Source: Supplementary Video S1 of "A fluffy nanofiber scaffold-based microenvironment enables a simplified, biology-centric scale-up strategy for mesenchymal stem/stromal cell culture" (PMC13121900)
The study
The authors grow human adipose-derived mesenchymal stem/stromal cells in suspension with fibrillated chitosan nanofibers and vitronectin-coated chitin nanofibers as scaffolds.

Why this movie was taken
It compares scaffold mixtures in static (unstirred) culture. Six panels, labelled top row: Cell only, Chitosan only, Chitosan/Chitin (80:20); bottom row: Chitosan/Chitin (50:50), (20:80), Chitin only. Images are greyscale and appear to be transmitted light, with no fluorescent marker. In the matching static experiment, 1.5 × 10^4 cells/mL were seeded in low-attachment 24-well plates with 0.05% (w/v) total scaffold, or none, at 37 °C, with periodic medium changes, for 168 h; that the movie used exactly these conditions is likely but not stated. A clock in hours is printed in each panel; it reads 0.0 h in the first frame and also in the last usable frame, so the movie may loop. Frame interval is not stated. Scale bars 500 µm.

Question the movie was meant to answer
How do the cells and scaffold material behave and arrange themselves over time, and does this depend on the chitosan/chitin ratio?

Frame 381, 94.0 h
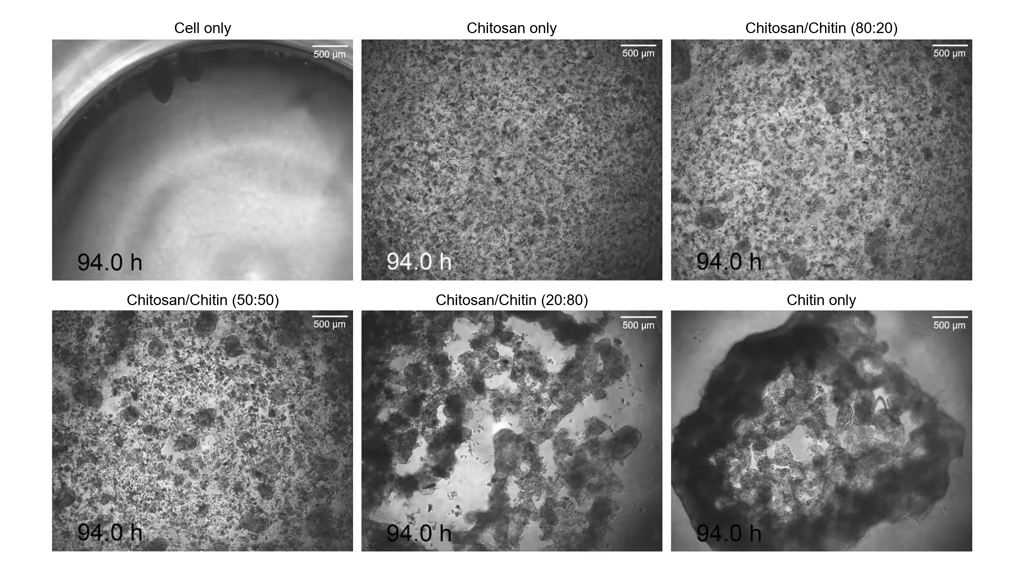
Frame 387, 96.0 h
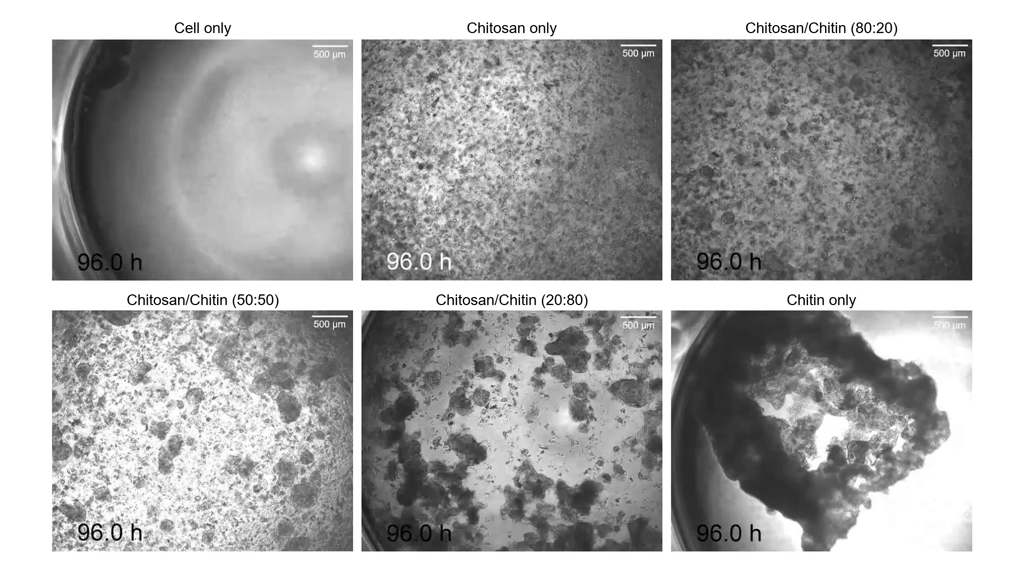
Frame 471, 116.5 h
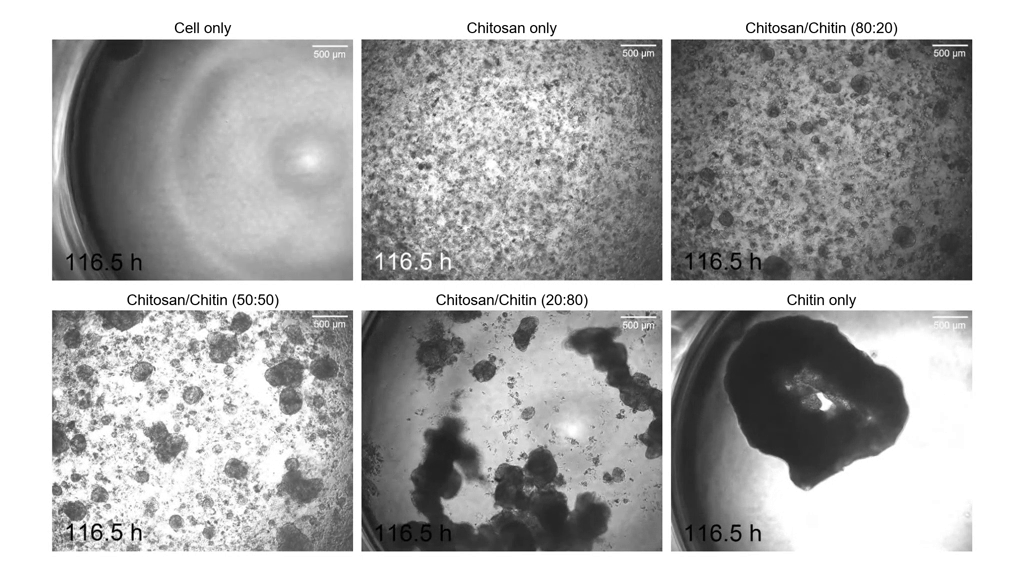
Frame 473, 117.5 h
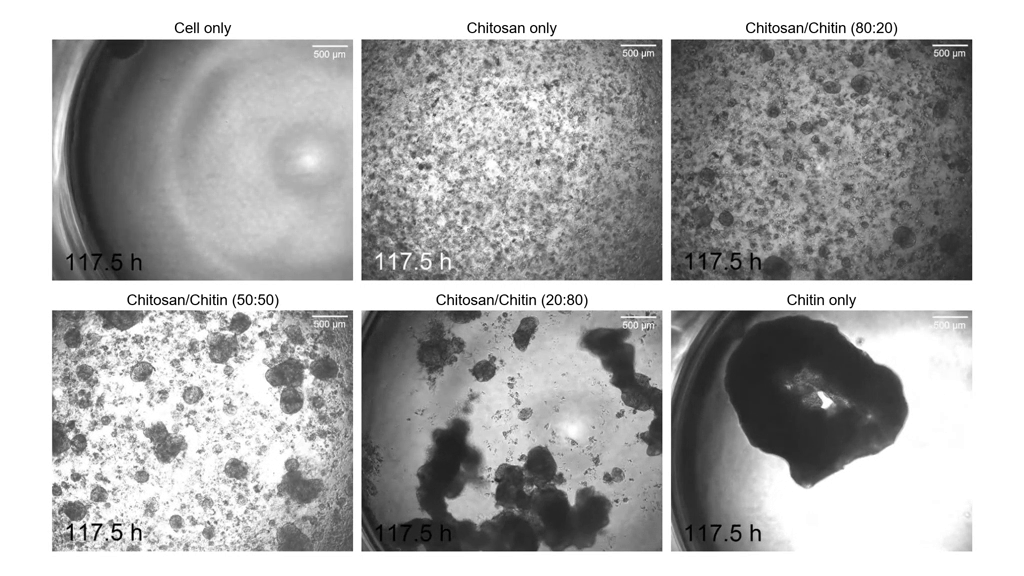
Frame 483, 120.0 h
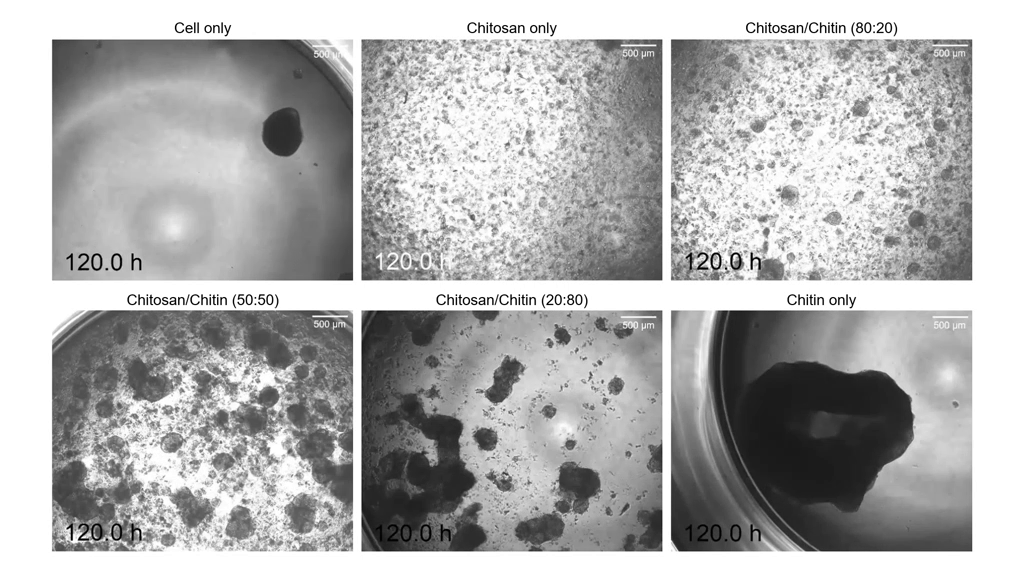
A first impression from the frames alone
Compaction seems to come in bursts after each handling event, then decays. Seen: edge movement is slow just before 94 h. After the 95 h disturbance the mat narrows from about 3.5 to 2.6 mm in 20 h, fastest at first and slowing by 116.5 h. After the 118 h disturbance the hole narrows to a slit by about 125 h and the height falls mostly in the first hours. Known: stromal cells in restrained collagen gels contract them quickly once released, and serum lipids such as LPA activate Rho and myosin. Inference: handling may release floor or wall attachments, or fresh medium may restart contraction. Turning of the mat at each event could mimic part of this, and the response after 142 h is weaker (about 10% narrowing).

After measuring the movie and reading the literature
Cell-fibre mat shrinks faster after first medium change
In one well, a mat of stem cells and chitin fibres that had been shrinking slowly was turned upside down at its first medium change, and its centre then shrank several times faster for some 15 to 20 hours, while the next two medium changes gave no comparable burst.

The proposal was that a mat of human stromal cells and chitin fibres compacts in bursts, one after each handling event. The count is against it: 1 of 3 testable medium changes was followed by a burst, in one well. The tests needed for a cause (release without new medium, new medium without movement, a contraction inhibitor) cannot be run on these movies.

The supplement identifies the events. Video S1 was filmed in a low-attachment 96-well plate; medium was half-replaced three times over at 96 h and every 24 h after, and not before. Picture jumps at 95, 118.5, 142.5 and 166.5 h fit this.

Before the first change the centre of the mat loses 0.3 to 0.95% of its area per hour. Afterwards the rate is 3%, reaches 5% between 98 and 102 h, and falls to 0.5% by 117 h (synthetic shrinkage was recovered correctly). The outline falls from 6.4 to 4.0 mm2 more evenly, and could not be measured before the event because the mat overfilled the field.

The first reader missed that the mat was turned upside down. The later image matches the earlier one only after mirroring, when a hooked fibre, a slit and the outline line up. The immediate area change is about 6% or less, so recoil is not the main part. Inversion also means that the other face was viewed, which may inflate the jump, though not the decay that follows.

At 118 h the repeat fails: about 1.25% per hour before and 1.2% after, then a decline. After 142 h there is little net change. The 50:50 well converges increasingly from 118 to 142 h and then stops, the opposite of burst and decay.

The best reading, at about 55%, is that the change freed a mat held by the floor and the cells then contracted it. Fresh medium may have helped: small-scale motion rose in the chitosan-containing wells I measured. Against a general medium effect, the 20:80 well stopped converging consistently after 95 h. Release and medium coincide in one well and cannot be separated; cell contraction and restraint are inferences.

The source paper says only that chitin fibres gradually entangle; its static-culture figure and supplement do not show this. The nearest known result is anchored fibroblast collagen, flushed free, which contracts fast and then slowly (PMC6650198); MSCs also contract floating collagen (PMC6629071). What is left is one uncontrolled example on chitin fibre: a handling caution, worth a controlled test.

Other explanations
1) Fresh medium alone: for, no change before 96 h, delayed peak, more motion in chitosan-containing wells; against, no burst at 118 or 142 h and no convergence in 20:80 after 95 h. About 15%.
2) Passive refolding of the inverted mat (thick rim settling over the thin centre): for, the outline is steadier than the interior; against, both keep shrinking for 20 h. About 15%.
3) Change of viewed face or lighting: for, inversion puts the other face in focus and pre-event outline rate is not measurable; against, the decay from 5 to 0.5 %/h occurs within one continuous view, so at most the size of the jump is inflated. About 15%.
4) The first reader's rule, a burst after each event: 1 of 3, not supported. In the 50:50 well inward strain starts after 118 h (-0.07 to -0.67 %/h), rises to -1.03 and stops after 142 h, the opposite of burst-then-decay.
5) One smooth decay across events: does not fit the interior at 95 h, but fits 114-142 h.

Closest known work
Nearest: PMC6650198 (opened): anchored fibroblast collagen matrices, half the medium replaced daily, flushed free by pipette; area falls in a fast recoil within 10 min, then a slow phase. Same: flushing free followed by contraction. Differs: chitin fibre with MSCs, accidental inversion, small instant loss, main contraction over about 20 h.
PMC6629071 (opened): MSCs contract floating collagen gels (high density to 36% of area in 24 h), affected by serum and conditioned medium.
PMC8947357 (opened): UCMSCs on Cellhesion MS; the earlier Cellhesion VP needed pipetting because of severe aggregation; no contraction kinetics in the passages read.
PMC1318462 (search result only): serum and TGF-b1 increase gel contraction.
Left as new: one uncontrolled example of faster contraction after a medium change that inverted a chitin fibre mat.

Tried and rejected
Fixed-threshold areas merged mat and wall. Chord width included the wall. Whole-panel flow after 118 h is dominated by static background, so wall-excluded outline area was used. SIFT was unavailable; one script gave no output and was rerun shorter. Unmirrored matching across 95 h failed. Motion in the other wells as pure noise was tested by lag: it mostly grows with lag, weakly in chitosan only, and the floor is about 0.1 um in frame pairs that appear to be repeats. Not possible with these files: release and medium arms, inhibitor, replicate wells, outline rate before 95 h.

